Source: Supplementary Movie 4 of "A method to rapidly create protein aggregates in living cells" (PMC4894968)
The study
The authors engineer a fluorescent protein whose folding is controlled by a small cell-permeable ligand, Shield-1 (S1), and use it to study how living cells handle unfolded protein.

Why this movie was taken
It is the withdraw-and-return condition of a time-lapse set that also includes S1 kept throughout and S1 withdrawn for good. HEK293 cells, sorted for high expression, stably express a nuclear export signal, an FKBP12-derived destabilizing domain (L106P) and superfolder GFP as one fusion. The single greyscale panel is taken to be its GFP signal (epifluorescence, 37 °C, 5% CO2); brightness shows where the fusion is and how much. By the caption, S1 is withdrawn from 0 to 1 h, then given back from 1 to 8 h. The methods remove S1 by adding purified FKBP(F36V) to the medium as a sink. The printed clock runs from 0 to 14.5 h over 31 frames (roughly half an hour apart), longer than the caption says; the reason is unknown. No scale bar is visible in the frames seen.

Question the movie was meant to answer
How do the distribution and brightness of the GFP fusion in the cells change over time when the ligand is removed and later returned?

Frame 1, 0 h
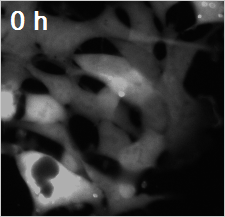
These HEK293 cells carry a fusion whose folding depends on a ligand. Shield-1 binds the FKBP12-derived L106P domain and holds it in its folded state. Without ligand the domain tends to unfold, and in other work on the same kind of fusion the ubiquitin-proteasome system slowly degrades it (PMC11648907). Superfolder GFP folds robustly on its own, so it can keep reporting the fusion's position after its neighbouring domain unfolds. The nuclear export signal should send the fusion out of the nucleus through exportin CRM1, so cytosolic quality control should face most of the load. Withdrawing ligand challenges a whole pre-made pool at once: cells could degrade it, hold it soluble or gather it into aggregates. Returning ligand then tests whether what remains can refold and disperse.

At the start, most cells hold the fusion smoothly across the whole cell body, as expected of a soluble, ligand-stabilised protein. They show no clearly dark nucleus, so export is incomplete or cytoplasm above and below masks the nuclei. One very bright cell surrounds a dim compartment made of two round lobes; without similar compartments in its neighbours, a vacuole is at least as likely as an export-depleted nucleus. Many ovals are as black as the empty background and are most likely gaps between cells. Expression varies widely despite sorting, so cells will probably face unequal loads, and the brightest are clipped. A few round bright spots already exist; they could be small aggregates, blebs or debris, and are the baseline for judging new foci.

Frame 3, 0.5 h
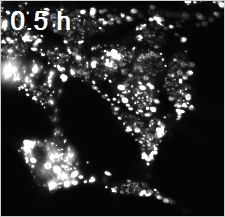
Without Shield-1, the cells' ready-made pool of fusion has collapsed into aggregates. Small foci packed the cytoplasm of nearly every cell within about six minutes, while the summed signal of the field hardly changed, so existing fusion was redistributed rather than newly made or destroyed. By 0.5 h the foci are fewer by about half and larger, and most cells have almost no diffuse signal left between them. Unfolded L106P domains probably expose sticky surfaces and self-associate faster than the proteasome can clear them, with small aggregates then growing by collision and merging. GFP itself still fluoresces, so it has stayed folded. Clipped foci hide any small loss, but in other work HEK293T cells with this kind of fusion keep their GFP for at least 4 h after ligand washout (PMC11648907), so aggregation probably outruns degradation here.

The foci remain scattered out to the cell edges, so there is no single juxtanuclear aggresome yet. The brightest cell keeps some haze and holds large clusters, fitting its heavier load. Cells also seem to draw in, leaving wider gaps and thin, foci-dotted bridges. Part of this is only thin margins going dark as soluble fusion leaves them; the rest could be proteotoxic stress, ordinary motility or a response to the medium handling.

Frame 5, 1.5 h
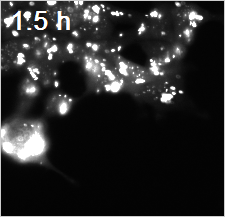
With Shield-1 back, the cells are regaining a soluble pool while their large aggregates persist. Until 1 h, still without ligand, foci kept gathering into fewer, larger clusters against an almost black cytoplasm. At 1.5 h, about half an hour after ligand return by the caption, a faint haze fills many cells again, tracing their bodies and thin processes. In the companion movie without ligand return the cytoplasm stays dark, so the refilling depends on the ligand; empty background is unchanged here, so rescaling is an unlikely cause. Two sources could feed the haze: molecules leaving aggregates and refolding around ligand, perhaps with Hsp70-type chaperones, or newly made fusion now protected from degradation. The frames cannot separate these. Fine foci are sparser, but they thin out without ligand too, so this need not mean dissolution.

The remaining clusters are lumpy, suggesting that granules stick together more than they fuse like liquid drops. The brightest cell, probably the most heavily loaded, has packed most of its foci into a huge mass beside a dimmer region of uncertain identity. Cells have shifted, and the rounded bright cell and the elongated neighbour are no longer visible; their fate is unclear.

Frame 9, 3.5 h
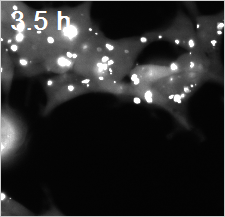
With ligand present, the cells keep rebuilding their soluble pool while their large aggregates lag behind. The haze brightens stepwise from 2 h and by 3.5 h fills most cell bodies smoothly, while the gaps between cells stay black. Fine foci thin out early in most cells; in a brighter-hazed cell on the far side of the cluster they linger past 2.5 h and then fade. Ligand is not needed for this: in the companion movie without ligand return, fine foci become just as rare by 3.5 h while the cytoplasm stays dark, so they can be lost simply by joining larger aggregates. Some may dissolve here as well, but their disappearance does not prove it. The haze keeps rising after most fine foci have gone, so newly made, ligand-protected fusion or slow release from large aggregates probably contributes.

The remaining aggregates are fewer and many are more compact, but they are clipped, so their mass cannot be judged. Cells show broad sheets and extended processes again; returning soluble fusion makes their thin margins visible, so how far they truly re-spread is uncertain. The brightest cell drifts to the field edge and blurs; its huge mass may have left view or focus rather than dissolved.

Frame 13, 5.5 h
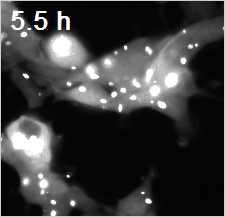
With ligand present, the cells' two pools still behave differently: the soluble fusion keeps rising slowly, while large aggregates persist. Cytoplasmic haze is somewhat brighter in most cells by 5.5 h, and the main cluster holds fewer, mostly compact aggregates. In its brighter-hazed region, foci gather into larger masses from about 4.5 h, so falling numbers partly reflect coalescence, not only dissolution.

What appears to be the brightest cell moves back into view, showing that its huge mass had not dissolved. The lobed mass presses against a dim, smooth compartment. This could be a nucleus kept dim by the export signal, but neighbouring cells show no such dark nucleus, so a vacuole is at least as likely. If it is the nucleus, the position resembles an aggresome, which in other work forms by transport along microtubules toward the centrosome (PMC1896156), but no transport is visible here. The cell's bright cytoplasm shows that soluble fusion can coexist with a large deposit.

Another aggregate-bearing cell rounds up between 5 and 5.5 h, perhaps entering mitosis or detaching under stress; rounding itself would brighten its haze.

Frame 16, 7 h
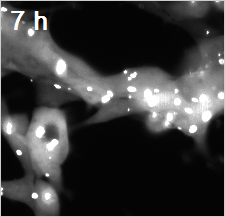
With ligand present, at least one heavily loaded cell is now reducing its large deposit. In the brightest cell, the joined mass beside the dim compartment loosens by 6 h, separates by 6.5 h, and by 7 h leaves two much smaller bodies flanking the compartment. The deposit's saturated area falls about threefold in that hour. Chaperones may extract fusion molecules that refold around Shield-1; in cell extracts Hsp110, Hsp70 and Hsp40 slowly dissolve disordered aggregates (PMC3194798). Some degradation is also possible. The cell also changes shape and flattens, which would reduce overlap and glare, so not all the apparent loss need be dissolution.

The main cluster is still gaining soluble fusion, yet keeps many aggregates, some of which gather into a larger lumpy mass by 6.5 h. Dispersal and coalescence therefore probably continue side by side, at different rates in different cells.

The rounded cell stays round through 6.5 h, but by 7 h spread, aggregate-bearing cytoplasm occupies its place. It probably re-flattened, perhaps after mitosis, although no daughter pair is clear.

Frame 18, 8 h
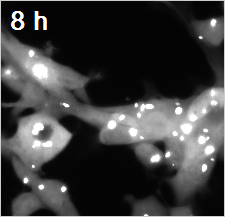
Seven hours after ligand return by the caption, the cells hold a well-restored soluble pool beside aggregates they still have not cleared. Haze changes little overall in this hour, so refilling has probably slowed as synthesis, release and turnover approach balance. Outside the brightest cell, saturated deposits now take up about half as much of the visible cell area as at 1 h. In the companion movie without ligand return that share is unchanged by 8 h, so ligand probably helps cells reduce aggregates; those cells started brighter, however, which may also matter.

In the brightest cell, the lower deposit breaks into several lumps by 8 h, but the upper one looks larger and lobed. The cell is rearranging its remaining deposit, with no clear further loss. Its dim compartment stays sharp, yet most neighbours show no equally dark nucleus, so a vacuole remains possible.

In the main cluster, the large mass is no longer seen as one body by 7.5 h, and separate compact aggregates remain at 8 h. Cells shift and slide over each other meanwhile, so separation or movement out of focus is as likely as dissolution. A few smooth cell portions show no aggregates, consistent with uneven loads or uneven clearance.

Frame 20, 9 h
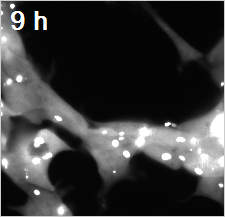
Past the caption's 8 h endpoint, the cells keep both pools: smooth cytoplasmic fusion and compact aggregates. No cell fills with fine foci, as nearly all did within minutes of ligand withdrawal, so Shield-1 is probably still present and protecting the soluble fusion.

The far end of the main cluster gains a saturated, sharp-edged cell portion by 8.5 h, and by 9 h a rounded, saturated mass lies there. Synthesis is unlikely to brighten a cell so much in half an hour. A highly expressing cell has more likely crawled in and then contracted or rounded up; mitosis or death cannot be told apart here, and a large aggregate within it could be hidden by clipping.

The previously brightest cell keeps its deposits around the dim compartment, which looks smaller and less sharply bounded by 9 h as the cell is reshaped among its neighbours. Changed overlap or focus could explain this, so its identity stays open. Elsewhere aggregates mostly move with their cells, without clear net clearance.

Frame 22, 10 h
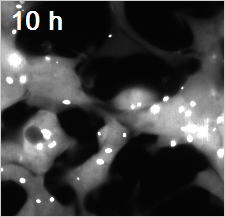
The cells still hold soluble fusion beside compact aggregates, and motility changes the scene more than clearance does. Part of the main cluster pulls away as an elongated cell by 10 h, carrying its aggregates along. A cell on the cluster's edge bulges by 9.5 h and looks domed by 10 h, keeping two foci. Its brighter haze can come from greater thickness, without added fusion. The saturated rounded mass is gone by 9.5 h, through re-spreading or leaving the field.

The previously brightest cell keeps three lumpy deposits, now gathered along one side of its dim compartment, with no clear shrinkage. That compartment is round and sharp again, so its blurring at 9 h was probably overlap or focus. It is small for a HEK293 nucleus and still has few counterparts in neighbours, so I now lean toward a vacuole.

Deeper in the cluster, scattered deposits become one glaring patch by 10 h, through gathering or overlap of cells. Persistent haze without a new burst of fine foci still fits ligand being present.

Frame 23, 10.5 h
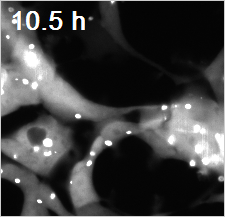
The cells mainly reshape and pull on one another in this half hour, carrying their aggregates along rather than clearing them. The elongated strand that split from the cluster bends into an arch and still holds about five foci in a similar order, as expected if solid deposits ride passively with the cytoplasm. A neighbouring cell sheet narrows into a brighter, tapered body joined to the cluster by a thin bridge; greater thickness could explain its brightness. The domed cell is no longer distinct, through flattening or movement, so I cannot say it divided.

Deeper in the cluster, the glaring patch gives way to separate compact aggregates, so at 10 h it was probably deposits crowded together or overlapping cells rather than one merged mass.

In the previously brightest cell, the largest deposit is rounder, while the dim compartment becomes notched beside it. Faint small pits in its cytoplasm favour a vacuole modestly. Smooth haze without new fine foci still suggests ligand protection.

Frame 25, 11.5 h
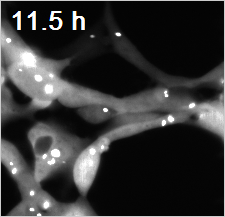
The cells draw into taut strands around widening gaps, probably through contractile tension, while their aggregates travel with them. The aggregate-packed end of the cluster retreats to the field edge by 11 h, and by 11.5 h mostly smooth, bright cytoplasm remains in view there. Its deposits have most likely moved out of view rather than dissolved, since the cells carrying them visibly shifted.

The arched strand's foci separate into two groups: one moves toward the cluster, while the other stays with a brighter lower part that contracts into a spindle-shaped body. A boundary between the two parts is visible at 11 h, so I should correct my reading of one elongated cell: it was probably at least two, joined or overlapping. The spindle's extra brightness fits thickening better than new synthesis.

The previously brightest cell keeps three deposits without clear shrinkage, and its dim compartment returns to a smooth oval, so the notch was a reversible deformation. Smooth haze persists without new fine foci.

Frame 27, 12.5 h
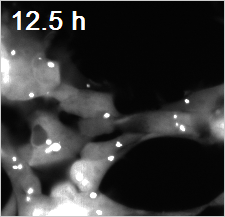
The cells change shape strongly while their aggregates persist. The spindle-shaped cell rounds into a saturated ball by 12 h, then loses much of that glare by 12.5 h, when two deposits are visible inside it again. Rounding probably piled cytoplasm into a thicker layer and hid the deposits, so they were neither dissolved nor newly made. A second bright lobe now sits close by, so mitosis is possible, but it merges with a saturated mass at the field edge that may be another cell, and no division is visible.

The thin strands bridging the upper gap thin by 12 h and are gone by 12.5 h. They have probably detached and retracted under tension, with at least one focus withdrawing into the cell body.

In the previously brightest cell, two deposits join by 12 h and stay lobed, fitting solid-like sticking rather than liquid fusion. Its dim compartment narrows by 12.5 h. Soluble haze continues without a new burst of fine foci.

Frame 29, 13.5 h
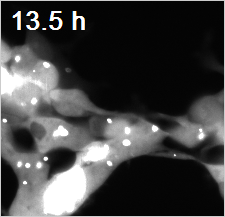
The cells pull together into a compact, shared cord, and their aggregates gather with them rather than clear. In the previously brightest cell, the separate deposit touches the joined pair by 13 h, and all three form one lobed mass by 13.5 h. The mass keeps its lumps, again fitting solid-like adhesion. Its dim compartment persists.

The saturated mass at the field edge moves into view as a large, smooth-edged body tapering toward its neighbour. It is most likely a separate, highly expressing cell, which weakens my suggestion of mitosis at 12.5 h. The cell that had rounded probably becomes the irregular saturated patch above it at 13 h. Its two deposits can no longer be resolved, through renewed thickening, gathering or overlap.

Cells beyond them close part of the gap by 13.5 h. A smooth neighbouring cell contracts into a teardrop with a thin tail, consistent with tension. Soluble haze continues without a burst of fine foci, so ligand protection probably still holds.

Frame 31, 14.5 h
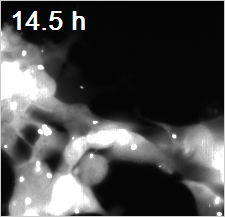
The cells end the movie with two coexisting pools, restored soluble fusion and aggregates they have not cleared, while they continue to contract and rearrange. The heaped end of the cluster at the upper field edge saturates strongly by 14 h, its clipped area growing about threefold in half an hour, and haze brightens in several other cells too. Piled-up, thicker cells explain so fast and uneven a rise better than new synthesis, though the frames cannot prove it. The previously brightest cell draws up into a brighter triangle by 14 h, then thins and dims by 14.5 h. Its lumpy deposit remains, with one lump nearly separate again, so the joined mass was probably adhering granules. Its dim compartment is no longer visible from 14 h, through reshaping, overlap or focus, and its identity stays unresolved.

The two saturated bodies run together at 14 h but are joined only at a narrow point by 14.5 h, as the lower one spreads, consistent with separate cells. Beside them, a smooth cell bulges and rounds into a ball, keeping one focus at its rim. This could be mitotic entry or detachment.

Without a second burst of fine foci, ligand protection probably persists. Returning Shield-1 restored soluble fusion but had not reversed aggregation completely.

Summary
In these HEK293 cells, Shield-1 holds the destabilizing domain folded, so the fusion stays soluble and superfolder GFP reports where it is. At 0 h most cells hold it smoothly, at very unequal levels. Within about six minutes of withdrawal, foci pack nearly every cell while summed signal hardly changes. By 0.5 h they are fewer and larger, with little soluble signal between them, and they keep gathering until 1 h. The pre-made pool itself must aggregate, probably through exposed sticky surfaces.

After ligand return at 1 h, soluble haze appears by 1.5 h, fills most cells by 3.5 h and slows around 8 h. In the companion movie without ligand return the cytoplasm stays dark, so refilling depends on ligand. Refolding of released molecules, probably with chaperones, and protected new synthesis could both supply it. Fine foci mostly disappear, but they do so without ligand too, so coalescence may suffice. Larger aggregates move with their cells and persist, yet take up about half as much of the cell area by 8 h as at 1 h; without ligand this share does not fall. One cell's large deposit shrinks between 6 and 7 h. Both pools remain at 14.5 h, while cells contract, round and pile up.

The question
The movie answers this partly. Distribution is clear: the fusion goes from diffuse (0 h) to many foci (about six minutes), then to fewer, larger clusters (0.5–1 h). After ligand return, diffuse signal comes back (1.5–3.5 h) beside aggregates that last to 14.5 h. Redistribution is therefore fast, and recovery is slower and incomplete.

Brightness is answered mainly in direction. Haze falls, rises until about 8 h, then varies, with a late rise from 13 to 14 h that crowding and thickening probably explain. Aggregates are clipped, and cell thickness and drift alter intensity. Total fusion, degradation and the share from refolding cannot be measured. The frames also cannot explain why the clock runs past the caption's 8 h.

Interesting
First, deposits behave like sticky solids. In the brightest cell, lumps join by 13.5 h, stay lobed, and one nearly separates by 14.5 h. In other work aggregates of this kind of fusion are amorphous (PMC11648907). With ligand back, typical deposits stop growing after about 5 h, whereas those in the companion without ligand keep enlarging; its cells started brighter, so load may contribute. Aging into a ligand-resistant state is possible; I am moderately sure of solid-like behaviour, much less of aging. Photobleaching recovery, and returning ligand after different delays in cells of matched expression, would test these.

Second, cells seem to draw in during withdrawal. Part of this is thin margins going dark as soluble fusion leaves them, and covered area also falls in the companion kept in ligand. Another companion stays steady for 20 minutes before withdrawal and loses area after it, so aggregation or the medium change may still contribute; I am unsure. Adding the FKBP(F36V) sink to cells lacking the destabilizing domain, with a membrane marker and stress-response and actin reporters, would separate these.

Third, most cells show no clearly dark nucleus despite the export signal, with or without a ligand challenge, while the brightest cell keeps a dim compartment until 13.5 h. For most of the movie that compartment is smaller than most nuclei in the companion with nuclear-targeted fusion, assuming equal magnification, so I lean toward a vacuole. Export may be incomplete, or out-of-focus cytoplasm may mask nuclei. Confidence is low. A nuclear marker, confocal sections and CRM1 inhibition would resolve this.

